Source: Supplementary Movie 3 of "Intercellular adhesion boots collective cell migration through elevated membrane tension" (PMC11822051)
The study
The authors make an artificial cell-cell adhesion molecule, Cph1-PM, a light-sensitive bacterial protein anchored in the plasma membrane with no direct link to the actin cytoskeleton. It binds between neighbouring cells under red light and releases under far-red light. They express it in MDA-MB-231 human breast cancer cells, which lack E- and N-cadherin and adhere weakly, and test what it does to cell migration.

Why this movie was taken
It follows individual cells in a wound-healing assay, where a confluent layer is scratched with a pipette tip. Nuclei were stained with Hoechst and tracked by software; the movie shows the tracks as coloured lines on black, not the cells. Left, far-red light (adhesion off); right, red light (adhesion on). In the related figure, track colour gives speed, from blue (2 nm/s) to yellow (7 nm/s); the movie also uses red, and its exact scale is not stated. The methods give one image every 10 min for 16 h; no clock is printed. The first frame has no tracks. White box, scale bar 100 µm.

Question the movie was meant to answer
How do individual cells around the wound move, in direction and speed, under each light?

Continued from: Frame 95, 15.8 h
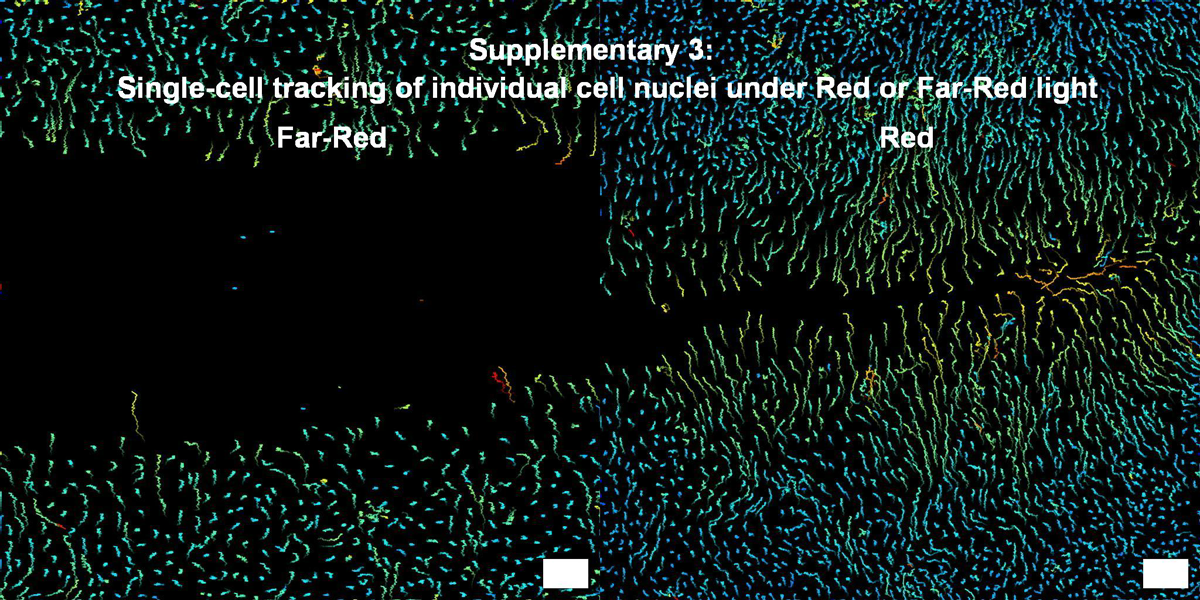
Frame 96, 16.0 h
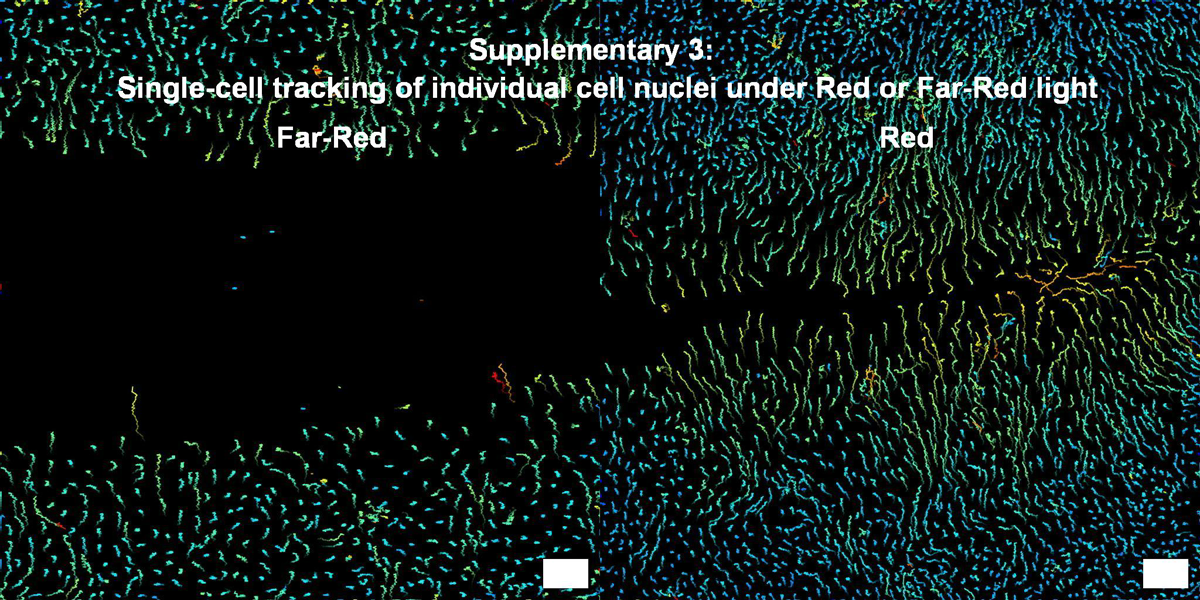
Neither population changed its behaviour in this last 10 min. At 2-7 nm/s a nucleus moves only about 1-4 µm, close to what the tracks can resolve, so the red-light leaders' tiny steps show neither a new slowdown nor a new turn. Cells in the closed stretch do not visibly disperse or regroup.

The red-light sheet ends with its fronts merged along one stretch, and about 35-150 µm apart in nuclear position over most of the rest. Aligned movement reaches at least 300-400 µm back, while the deepest cells stay slow. The far-red sheet keeps a gap near 640 µm; its margin and interior do drift inward, but slowly and with a looser shared heading. This fits Cph1-PM adhesion coordinating crawling through membrane and cortex, without a built-in actin link. Density and starting gap differed, so these tracks alone cannot establish that cause.

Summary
MDA-MB-231 cells crawl by protruding, gripping the substrate and contracting their rear. A scratch frees the margin cells, and under red light Cph1-PM also binds neighbours together without built-in actin coupling. From about 1 h, red-light margin cells moved inward in parallel at nearly 6 nm/s. The shared heading spread backward, to cells 200-300 µm behind the margin by 3.9 h and 300-400 µm by about 6-8 h. From roughly 4 h leaders slowed steadily, to 4.4 nm/s by 9.8 h and about 2-3 nm/s at the end, while deeper rows sped up until 8-10 h. Where the fronts came closest, cells turned along the wound from about 10.3 h, and by 15.8 h opposing nuclei were as close as neighbours. At 16.0 h one stretch had merged and nuclei over most of the rest stood about 35-150 µm apart.

Far-red margin cells advanced at about 3 nm/s until 6-7 h, then slowed below 2 nm/s. Their gap shrank from about 875 µm at 3.9 h to 640 µm. Contact bonds probably pass pulls through membrane and cortex, but tracks show neither bonds nor forces.

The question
Under red light, cells many rows deep move toward the gap in nearly parallel, persistent tracks, fastest near the margin and slow in the deep interior (3.9 and 7.7 h). Near closure, some turn sideways toward the open part of the gap (13.8 and 16.0 h). Under far-red, margin cells head inward at about half the speed, and neighbours agree less. Interior cells start without shared direction, then drift inward weakly from about 4-6 h. The fastest far-red cells often run sideways or zigzag.

The movie answers clearly how the cells move in these two fields; track colour seems to average each track, so speed changes had to be read from displacement. It answers only partly whether adhesion causes the difference: the red field starts about 1.8 times denser, its gap starts narrower (about 580 against 980 µm), and only one field per light is shown. In non-dividing MDCK sheets denser cells move more slowly [PMC5990758], so density need not favour red, but it was not tested here.

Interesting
First, some red-light cells at the closing seam stay among the fastest and run along it (13.8-16.0 h), even with opposing nuclei only 25-30 µm apart. Contact inhibition may redirect them while weak bonds slide. The turning is clear, its cause uncertain; image membranes and Cph1-PM together, and switch to far-red just before the fronts meet.

Second, direction spreads backward under both lights, but earlier, deeper and more strongly under red (2.4-9.8 h). Free space alone may start the spread, and adhesion or density may strengthen it. I am fairly sure of the pattern, not its cause; match densities, and compare with non-binding Cph1 under both lights.

Third, one red-light leader separates from its row and then curls in place (5.9-16.0 h), whereas a far-red cell first runs along the margin and then goes inward alone, covering about 250 µm net in 12 h. Adherent leaders may need neighbours to persist, but another red-light cell stalled while still in its row. Confidence is low, with so few cells; isolate many leaders by laser ablation or local far-red light and measure their persistence.

